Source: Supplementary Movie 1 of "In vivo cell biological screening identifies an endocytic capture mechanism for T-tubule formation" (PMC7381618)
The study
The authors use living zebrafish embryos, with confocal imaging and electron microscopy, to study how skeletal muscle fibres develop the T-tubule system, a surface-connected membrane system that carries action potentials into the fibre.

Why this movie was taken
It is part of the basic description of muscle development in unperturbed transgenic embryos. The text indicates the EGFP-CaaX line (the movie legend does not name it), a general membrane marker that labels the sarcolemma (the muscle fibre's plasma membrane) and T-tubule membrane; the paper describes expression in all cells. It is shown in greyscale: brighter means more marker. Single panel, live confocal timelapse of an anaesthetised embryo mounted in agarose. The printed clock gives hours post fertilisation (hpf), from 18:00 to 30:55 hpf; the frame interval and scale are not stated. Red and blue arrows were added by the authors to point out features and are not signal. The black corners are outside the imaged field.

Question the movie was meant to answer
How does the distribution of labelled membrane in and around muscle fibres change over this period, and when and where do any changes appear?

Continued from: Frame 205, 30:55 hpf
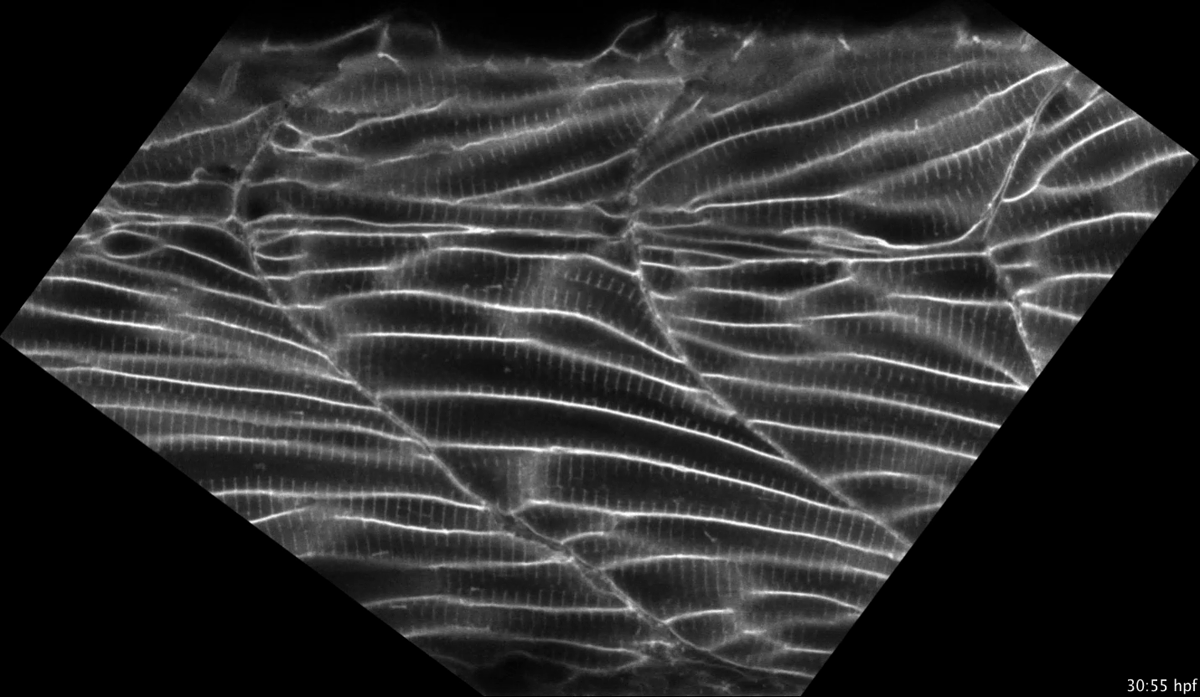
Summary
Skeletal muscle fibres build T-tubules by drawing surface membrane inward at regular sites, which in mature muscle lets the action potential reach the fibre interior. At 18:00 hpf the fibres already span their somites, but EGFP-CaaX marks mostly smooth sarcolemma with only short, unordered tubules and scattered spots. By about 20:00–20:05 faint, evenly spaced inpocketings line both an outermost fibre and the innermost fibre of one somite. By 20:35–20:50 the outermost fibre of the next posterior somite carries the clearest row, which the authors mark. Rows line several deep fibres by 22:00 and become distinct combs by 24:05. By 27:50 and 30:55 most fibres in view are striated at their borders, and lines bridge some narrow ends while the widest cores remain dark. The rows travel with the sliding somites, so they are anchored, probably at sarcomeric positions. Internal rods and spots come and go within minutes, as mobile endocytic tubules or carriers would. Meanwhile, a cohesive cell group crosses the muscle between about 25:00 and 27:40.

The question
The movie answers this partly. It shows clearly that labelled membrane changes from a mostly smooth fibre outline (18:00) to periodic transverse inpocketings (faint by 20:05, clear at 20:50), then to widespread combs with local bridging (24:05, 27:50, 30:55). New sites start at the sarcolemma, and inward extension is uneven. The frames do not support a simple order from outer to deeper fibres, because the innermost fibre beside the neural epithelium gains its comb as early as the outer ones. The more anterior somite's outer row precedes that of its posterior neighbour, as expected if older somites mature first. This order is tentative: the neural epithelium leaves view and chevron boundaries appear by the end, so the plane moved through different fibres, and fibre type is unlabelled. Exact onset times, growth rates, surface continuity and any contribution of the mobile rods to T-tubules remain unresolved.

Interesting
First, early ticks project mainly into one of two fibres sharing a border: at 20:35–21:20 the regular spacing is strong on one side and nearly absent on the other. Each fibre may time its own invagination, although two apposed membranes cannot be separated here. Confidence is moderate; mosaic membrane labelling with a sarcomere reporter would test it.

Second, transverse lines bridge narrow or tapered fibre regions (20:15–20:35, then from 27:50 to 30:55) while wide cores stay dark. At 27:50–28:00 the lines cross dark cytoplasm before diffuse signal rises there, so a section grazing the surface is not the whole explanation. In the companion movie with labelled actin, several dark cores also lack myofibrils, so tubules may extend only where myofibrils lie; a shorter inward path is the alternative. Confidence is moderate; volumetric imaging of single fibres with labelled sarcomeres, nuclei and an extracellular dye would separate these and test surface connection.

Third, the migrating group, probably the posterior lateral line primordium, moves with a strand bundle on its muscle side (26:15–27:40). The bundle could be axons, known to accompany the primordium (PMC6718271), or basal processes. Confidence is fairly high for the primordium and low for the bundle; primordium and neuronal reporters would identify both.

